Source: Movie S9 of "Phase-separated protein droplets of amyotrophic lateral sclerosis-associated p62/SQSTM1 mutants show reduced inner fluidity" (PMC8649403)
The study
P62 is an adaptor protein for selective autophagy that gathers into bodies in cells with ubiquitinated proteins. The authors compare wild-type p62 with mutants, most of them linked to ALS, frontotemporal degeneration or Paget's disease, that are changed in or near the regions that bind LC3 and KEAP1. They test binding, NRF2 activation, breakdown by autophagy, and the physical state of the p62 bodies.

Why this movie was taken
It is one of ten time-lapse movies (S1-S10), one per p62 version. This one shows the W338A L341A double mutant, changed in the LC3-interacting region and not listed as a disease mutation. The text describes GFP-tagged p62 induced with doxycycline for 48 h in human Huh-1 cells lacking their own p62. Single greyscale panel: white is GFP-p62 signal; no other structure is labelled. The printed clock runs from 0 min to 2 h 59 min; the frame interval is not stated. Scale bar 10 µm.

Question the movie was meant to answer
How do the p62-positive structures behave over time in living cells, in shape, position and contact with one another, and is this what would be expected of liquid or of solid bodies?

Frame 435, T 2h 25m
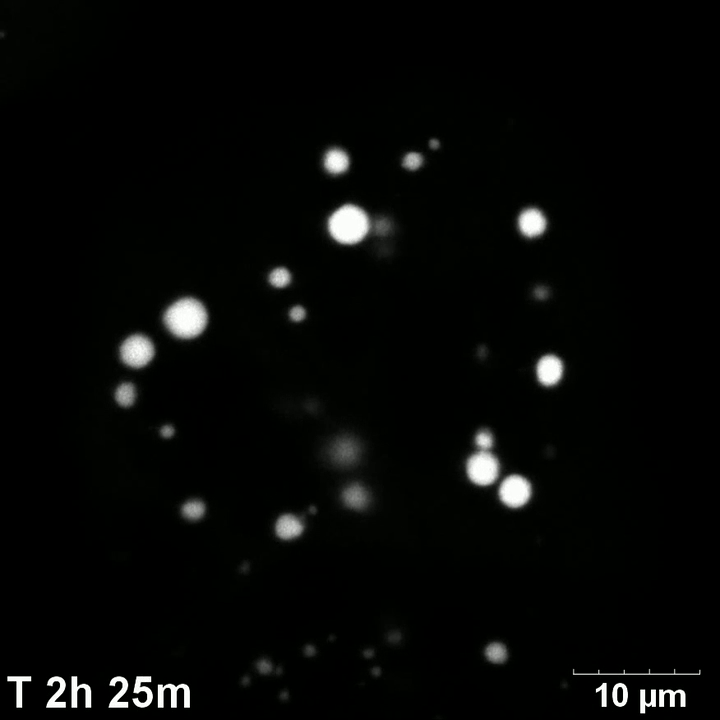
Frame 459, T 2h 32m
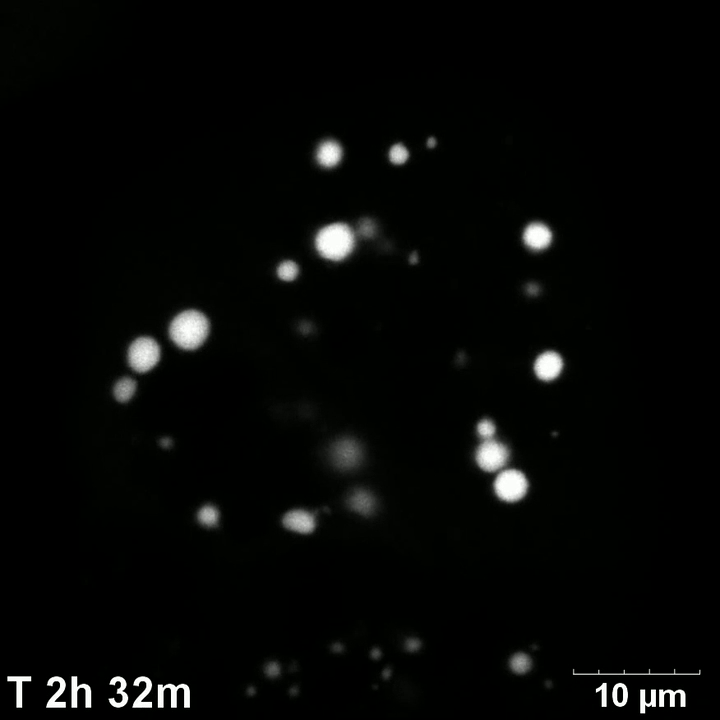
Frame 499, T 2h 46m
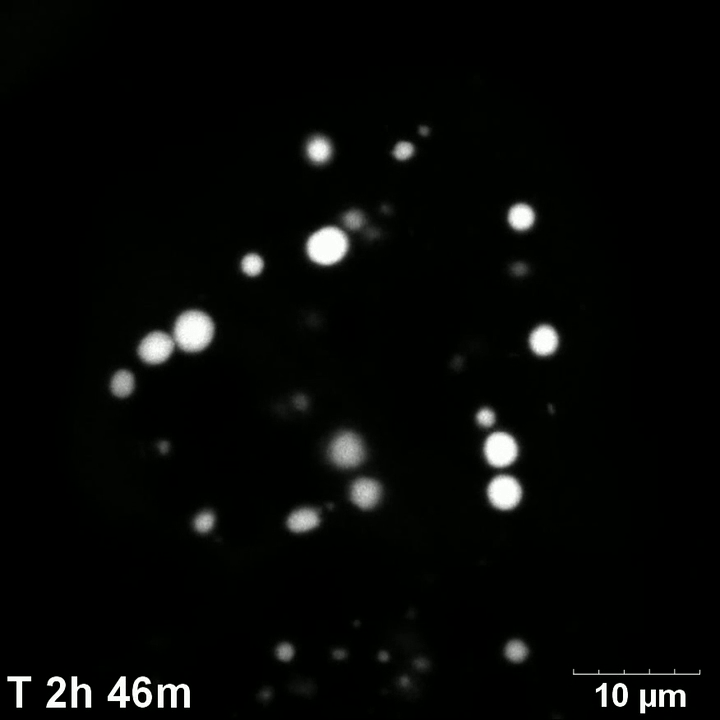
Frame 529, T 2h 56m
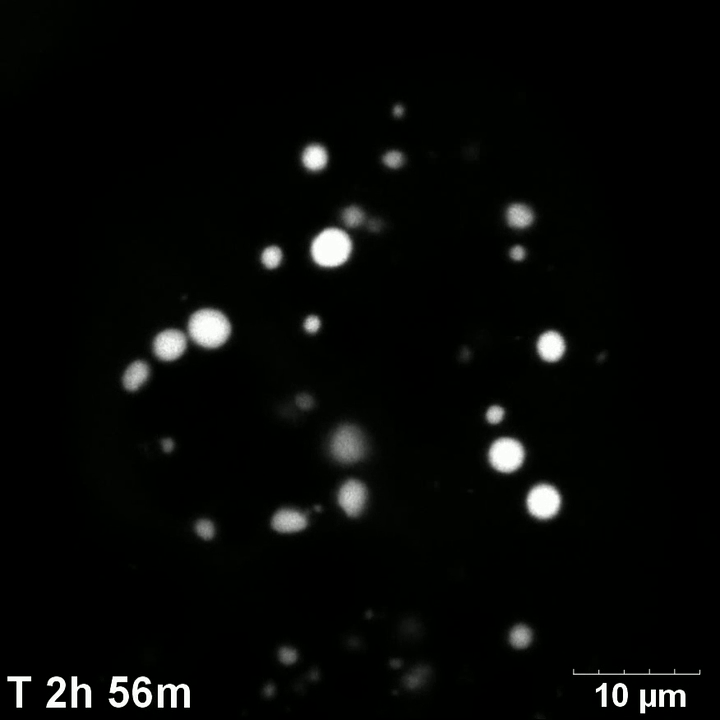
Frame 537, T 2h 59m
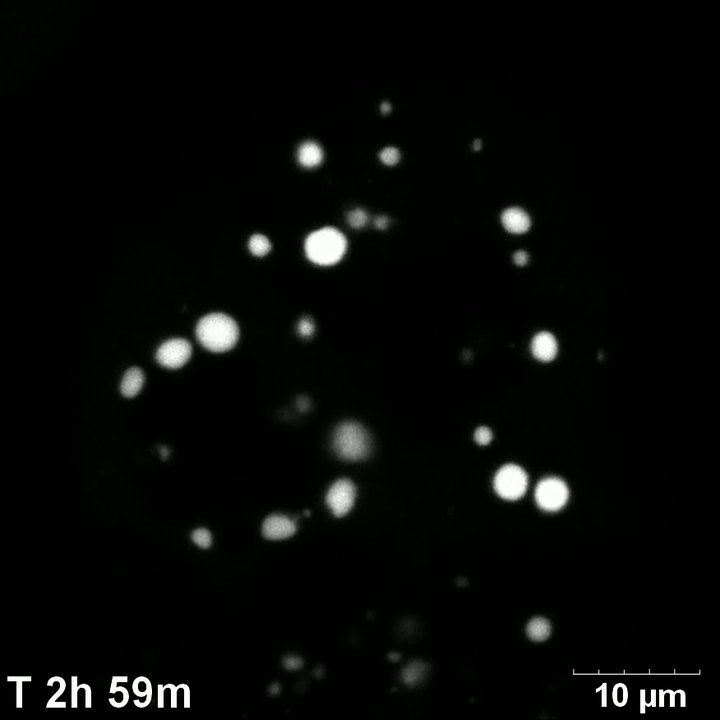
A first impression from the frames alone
Late ovals seem to line up tangentially around body-free areas and along the cell edge. Frames: at 2h59 the long axes are not obviously random. The two left-flank ovals lie along the curve of that flank, the lower bodies follow the lower side of the same dark area, and the mid right-flank body is elongated along the right margin. At 0 min these bodies were round. Inference: a shared stress, such as a large organelle or nucleus pressing outward or cortical tension during a cell shape change, may flatten soft p62 bodies. They would then act as passive force sensors. This goes beyond noting that several are oval, because orientation separates external compression from internal hardening. The sample is about six bodies judged by eye.

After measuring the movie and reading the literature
P62 droplets flatten along a dark area's rim
In one cell, all seven p62 droplets measured around a dark, probably nuclear, area end the movie with long sides roughly following its rim, four of them clearly oval, and a similar alignment next to dark boundaries appears in three of five other movies, but what shapes the droplets was not tested.

What could not be tested comes first. The movie has one label, one plane and no perturbation, so neither the identity of the dark area nor the cause of the ovals can be settled. The automatic local test is not significant in S9 itself (0.06, p=0.19; last part 0.14, p=0.17).

A liquid p62 body should be round unless something deforms it. Averaging the faint cytoplasmic GFP reveals two GFP-poor areas, probably two nuclei. Around the left one, 7 of 7 bodies in frames 521-539 have long axes within 39 degrees of the tangent (p=0.003); 4 of 7 are clearly oval, the others barely. The alignment is absent in frames 401-434 and climbs over the last windows, but 2 early windows also score high, so 5 of 18 pass p<0.05, and the last window is about 0.05 after correction. The first reader's eye was right for this ring. It was not right for the cell edge: 1 of 2 right-flank bodies fits, about 5 µm inside the margin and oval earlier.

Two of seven bodies lose and regain their oval shape within tens of frames, and a large fusion rounds up, which argues against hardening. However, ovalness rises with brightness in three bodies and with area in three, so focus or tilt may contribute.

In five other movies, 3 of 5 (S349T, wild type, G351A) show stronger alignment in the third of measurements with the steepest boundary than in the flattest third (0.62 vs 0.10, 0.51 vs 0.08, 0.43 vs 0.19). T350A does not separate (0.24 vs 0.27) and L341V is not significant. With the earlier fixed cut, wild type did not separate either, and lateness does not repeat in G351A or T350A. Each movie is one field, so this says nothing about mutants in general, and the test cannot tell nucleus from cell edge.

Outside constraint remains my best account at about 50%. Outward swelling is neither shown nor excluded: the mean radius is flat, the half-width recovers a little, five of six body distances shorten and one grows. The left gap to the cell edge widens, against cortical squeezing. Wetting of a membrane is the main rival.

The nearest opened paper describes spherical, fusing GFP-p62 bodies in Huh-1 cells and round or elliptical p62 gels by EM; orientation along a boundary is what is left as new. The source paper's Figs 6 and 7, supplement text and retrieved passages do not report it. Its practical value is a caution: circularity may depend on where a body sits.

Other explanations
1. Wetting or adhesion to nuclear envelope/ER membrane (~22%). For: rim contact; the source paper says p62 droplets associate with and surround membranes. Against: 2 of 7 bodies change shape within minutes while at the rim. Untested without membrane labels.
2. Projection, tilt or focus change (~12%). For: AR correlates with peak brightness in L1 (0.45), B2 (0.56) and B3 (0.49), and with area in B1 (0.52), B2 (0.73) and B3 (0.61); this may contribute to the apparent reversibility. Against: it does not by itself predict axes along the rim. Untested without 3D.
3. Unfinished fusion (~7%; more for B1, a composite body with a satellite whose axis also rotated by about 40 deg). Against: the large left fusion rounds to AR ~1.06 in about 30 frames.
4. Chance or post-hoc choice (~5%). One ring in one cell, picked after viewing; early windows score as high.
5. Motion blur or neighbour overlap (~2%). Step direction versus axis is -0.15 to 0.32 in the left ring; step size versus AR is low except B3 (0.54). A higher threshold gives the same result.
6. Hardening (~2%). Two bodies re-round and one fusion completes, subject to the focus caveat.

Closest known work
Nearest: PMC7782522 (opened by keyword), same group: GFP-p62 bodies in Huh-1 cells are spherical, move and fuse; immuno-EM shows round or elliptical p62 gels. What is left as new here: the direction of the ovals relative to a nearby dark boundary, and change over minutes in live cells.
PMC11574006 (opened by keyword): nucleoli elongate as nuclei squeeze through constrictions; same idea of a condensate deformed by its surroundings, but nuclear and with imposed confinement.
PMC10120019 (opened by keyword): lipid droplets indent hepatocyte nuclei; there the droplet deforms the nucleus.
PMC9424315 (opened by keyword): cytoplasmic forces move and merge nuclear droplets in oocytes.
PMC10191439 (not opened, abstract only): stress granules have non-spherical base shapes with an elastic term.

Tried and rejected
Swelling of the dark area: no clear increase in mean radius, not excluded. Tightening between dark area and cell edge: left gap widens. Cell-edge alignment: 1 of 2 right-flank bodies. One shared force pulse: L1-B1 r=0.58 (surrogate p=0.044) and B2-B3 r=0.72 (p=0.001), but B1 runs against B2 and B3 (-0.36, -0.49), L1-L2 is -0.13, and L1 also follows mid-right (0.69) and B3 upper-right (0.70), both outside the ring. First ellipse fits were unstable between windows, so ellipses were set by hand from averaged images; local-gradient tangents agree with them only moderately (0.58). Tracks with watershed splits were not used. Rotation tests treat bodies as independent, which is optimistic in one cell.

